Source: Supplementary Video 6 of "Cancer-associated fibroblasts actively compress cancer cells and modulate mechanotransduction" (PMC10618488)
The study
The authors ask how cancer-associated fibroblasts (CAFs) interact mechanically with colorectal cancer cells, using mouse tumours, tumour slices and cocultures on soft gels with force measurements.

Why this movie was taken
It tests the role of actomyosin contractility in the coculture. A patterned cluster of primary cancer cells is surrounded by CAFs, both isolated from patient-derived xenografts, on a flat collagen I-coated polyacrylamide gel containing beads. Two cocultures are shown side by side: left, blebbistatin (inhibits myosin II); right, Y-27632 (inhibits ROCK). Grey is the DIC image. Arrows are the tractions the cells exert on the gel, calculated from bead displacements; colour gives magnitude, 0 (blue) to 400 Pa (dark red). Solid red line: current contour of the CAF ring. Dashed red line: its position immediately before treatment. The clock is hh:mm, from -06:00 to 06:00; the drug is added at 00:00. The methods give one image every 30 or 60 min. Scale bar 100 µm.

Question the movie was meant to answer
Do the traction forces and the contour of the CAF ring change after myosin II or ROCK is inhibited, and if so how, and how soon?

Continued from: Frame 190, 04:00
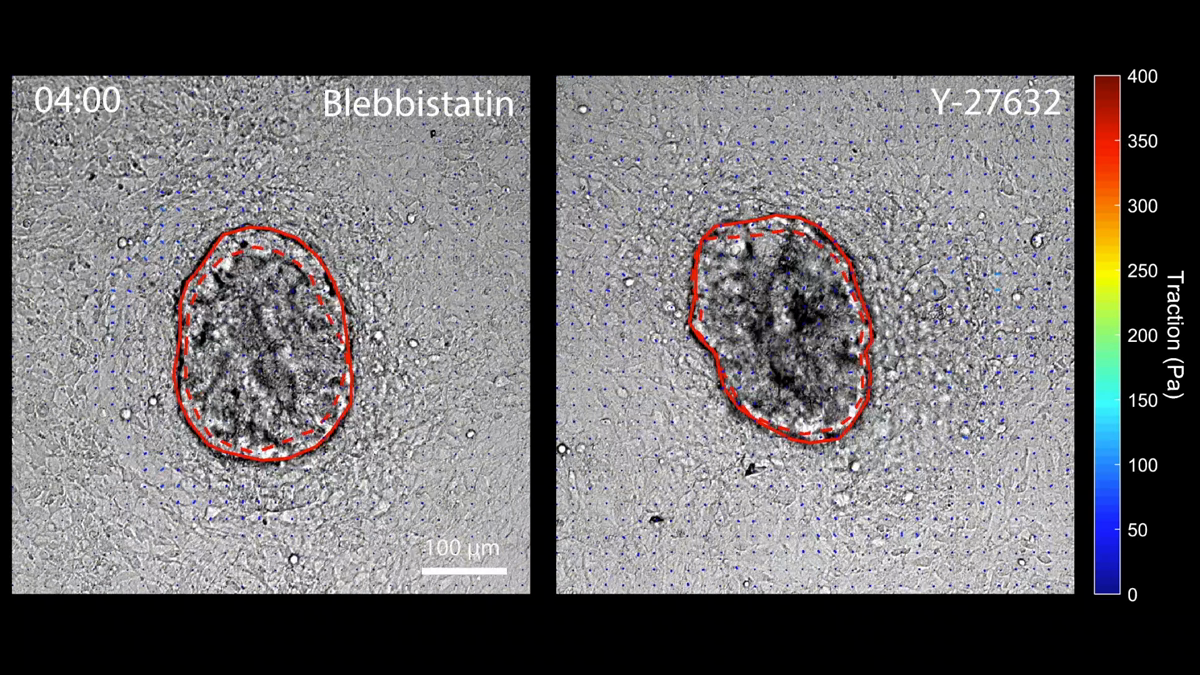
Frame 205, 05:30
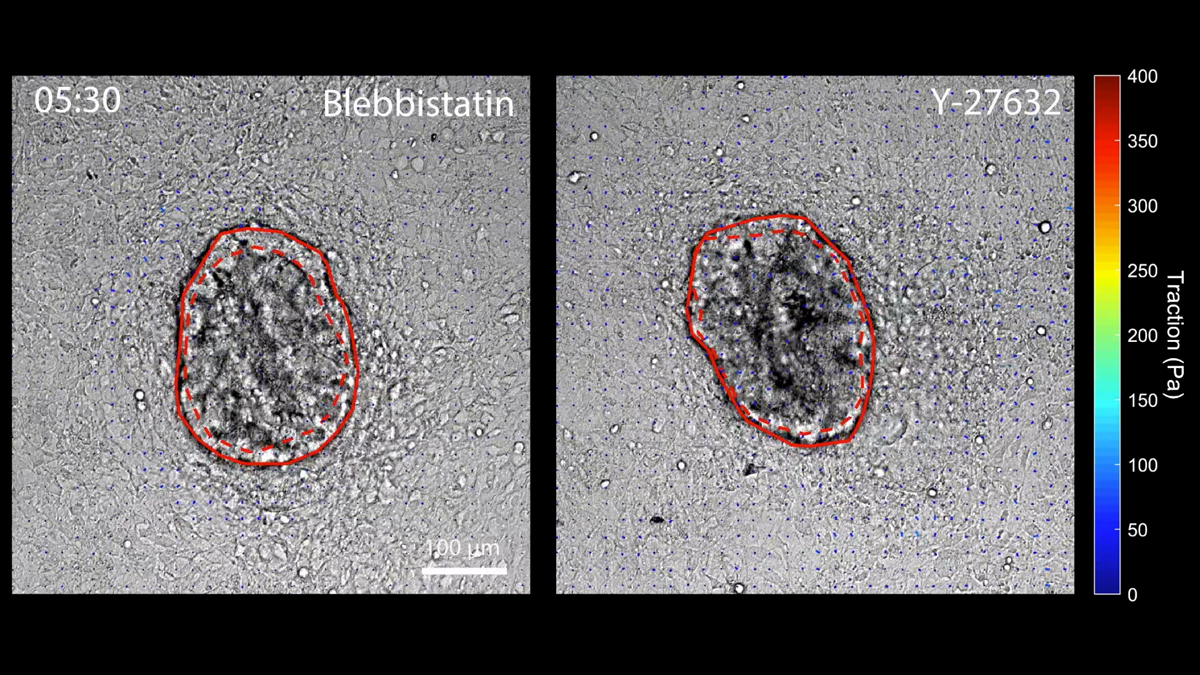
The fibroblasts recover neither traction nor grip on the clusters, and both rings still open slowly and unevenly. Tractions stay mostly below about 100 Pa in both cocultures, and the faint pulls along the former arc do not build. Neither pathway is therefore being effectively bypassed over these hours.

In the blebbistatin coculture, the right and lower margins gain roughly 5 to 7 µm while the top stops advancing. Each cluster gains only about 4% in outlined area over these 90 minutes, far less than the blebbistatin cluster gained in its first hours. With little traction to reclose the ring, most of the stored compression has probably been released, and the remaining creep could be viscous rearrangement of the cancer cells or slow spreading into a slack surround; the outline alone cannot separate them.

Under ROCK inhibition, the notch is already shallower at 04:30 and gone by 05:30, when the arc-facing edge has filled out by roughly 8 µm and the lower right by about 5 µm, while the opposite indentation persists. Repeated loss of the notch argues against a fixed passive band and fits shifting cell lobes, or uncertain contour tracing.

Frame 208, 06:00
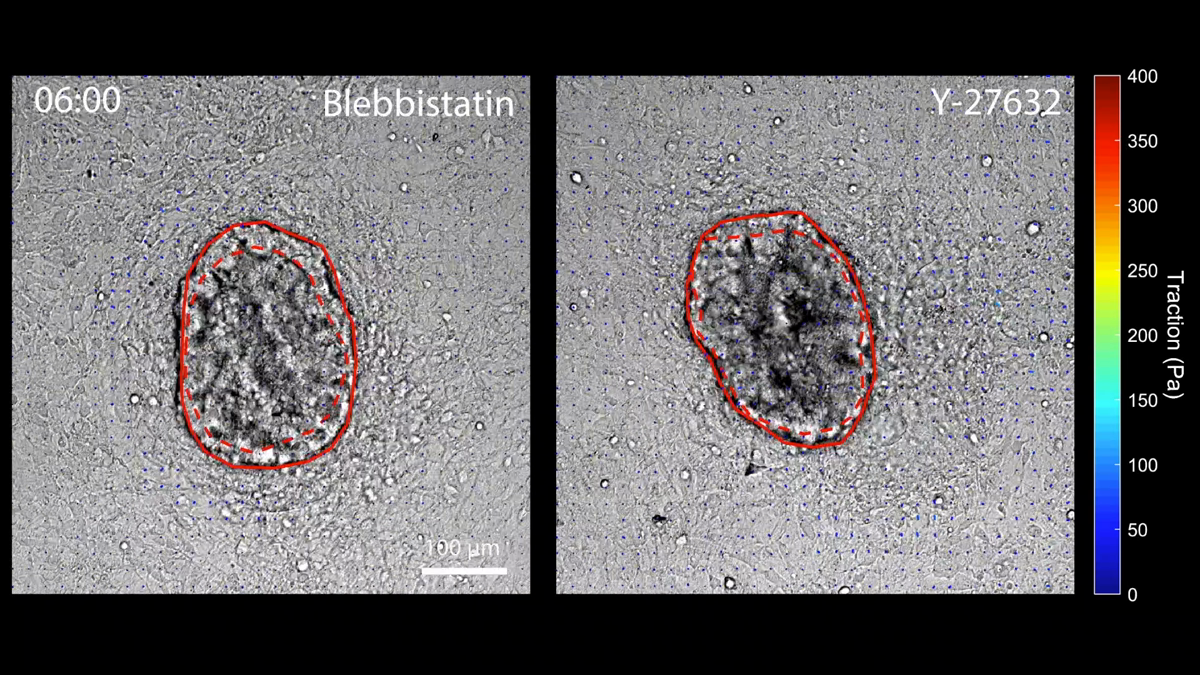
Six hours after nominal drug addition, the fibroblasts remain slack and both rings remain wider than before treatment. In the blebbistatin coculture, the margin moves out by about 7 µm at the top and 5 µm at the lower end while the sides shift by a few micrometres, mostly inward, so the cluster lengthens more than it enlarges. The pause at the top by 05:30 was therefore temporary, and no settled plateau is reached. With tractions almost all below 100 Pa, the cancer cells are probably shifting within a weakly resisting surround, though contour tracing may add to such small changes.

Under ROCK inhibition, the ring gains only about 4 µm at the top and keeps a shallower one-sided indentation. A few faint tractions persist around the former arc without a recovery of contractility.

Overall, traction collapsed within one 30-minute sampling interval in each coculture, whereas opening continued for hours. It reached roughly 20 to 30 µm at the tops and enlarged the outlined area by about 40% with blebbistatin and 23% with Y-27632 relative to the dashed reference. Compression thus appears to need ongoing ROCK-myosin activity, although both drugs also reach the cancer cells and no washout tests reversibility.

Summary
The fibroblasts grip the gel and pull mostly inward around each cancer-cell cluster, using actomyosin tension that must be continually renewed. From -06:00 to 00:00 many tractions stay near 400 Pa, though the loaded sites shift. Both clusters are slowly compacted meanwhile, shortening by roughly 15 to 20 µm end to end, mostly before -03:00, while their width hardly changes. ROCK inhibition removes nearly all strong traction by 00:30, and myosin II inhibition does so between 00:30 and 01:00. In each coculture the surrounding fibroblasts turn from flat to lumpy and sharply outlined in the same interval as the force loss. Both rings then open, fast at first and more slowly and unevenly later, without a clear plateau. At 06:00 the tops lie about 20 to 30 µm beyond their pre-drug positions, and both clusters exceed even their -06:00 size, so opening is more than reversal of the recent closure. The likeliest mechanism is release of compacted cancer cells from a contractile surround, with some contribution from cell spreading possible. Traction does not recover.

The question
Yes: both inhibitors abolish most traction and widen the contour. With Y-27632, near-400 Pa tractions are gone at 00:30. With blebbistatin, they are about a third fewer at 00:30 and collapse by 01:00. The dashed pre-treatment outline coincides with the 00:30 contour in both cocultures, so blebbistatin may have gone in after that image; the apparent 30-minute difference should not be read as slower drug action. The blebbistatin ring tightens slightly at 00:30, opens clearly by 01:00 and completes half its total opening by about 01:30. The Y-27632 ring has moved only about 5 to 7 µm at 01:00 and is half open by about 02:00. Frames at 00:00, 00:30, 01:00 and 06:00 show the contrast best. An untreated coculture in another movie of this study keeps strong traction patches for 36 hours with no such sudden loss. The movie answers whether, how and roughly how soon clearly for these two cocultures, limited by the 30 to 60 min sampling and uncertain addition time. It only partly answers why: both drugs reach both cell types, and no vehicle control or washout is shown.

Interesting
First, force falls within one interval but shape relaxes over hours. Stored compression may dissipate through viscous rearrangement of the cancer cells. I am confident of the lag, less of its cause; laser ablation of the ring, imaged every minute with labelled cancer-cell membranes, would separate recoil from spreading.

Second, before ROCK inhibition, fibroblasts anchor a strong traction arc roughly 110 to 150 µm from the cluster. Once the drug makes cell outlines visible, the arc's position matches the outer border of a crowded cell zone, so the arc may be the edge of one contractile sheet whose inner cells pass tension along. The arc is clear, the transmission a guess; cut between arc and cluster and measure recoil and traction on both sides.

Third, the clusters shorten before treatment, but only the blebbistatin cluster reopens mainly lengthwise: from 00:00 its length grows about 21% and its width 8%, against about 14% and 11% under Y-27632. The blebbistatin cluster was loaded mainly toward its two ends, so it may be recovering along the axis on which it was pressed. Confidence is low to moderate, with one cluster per drug; compare patterned circular and elongated clusters with labelled fibroblast actin and phosphorylated myosin.

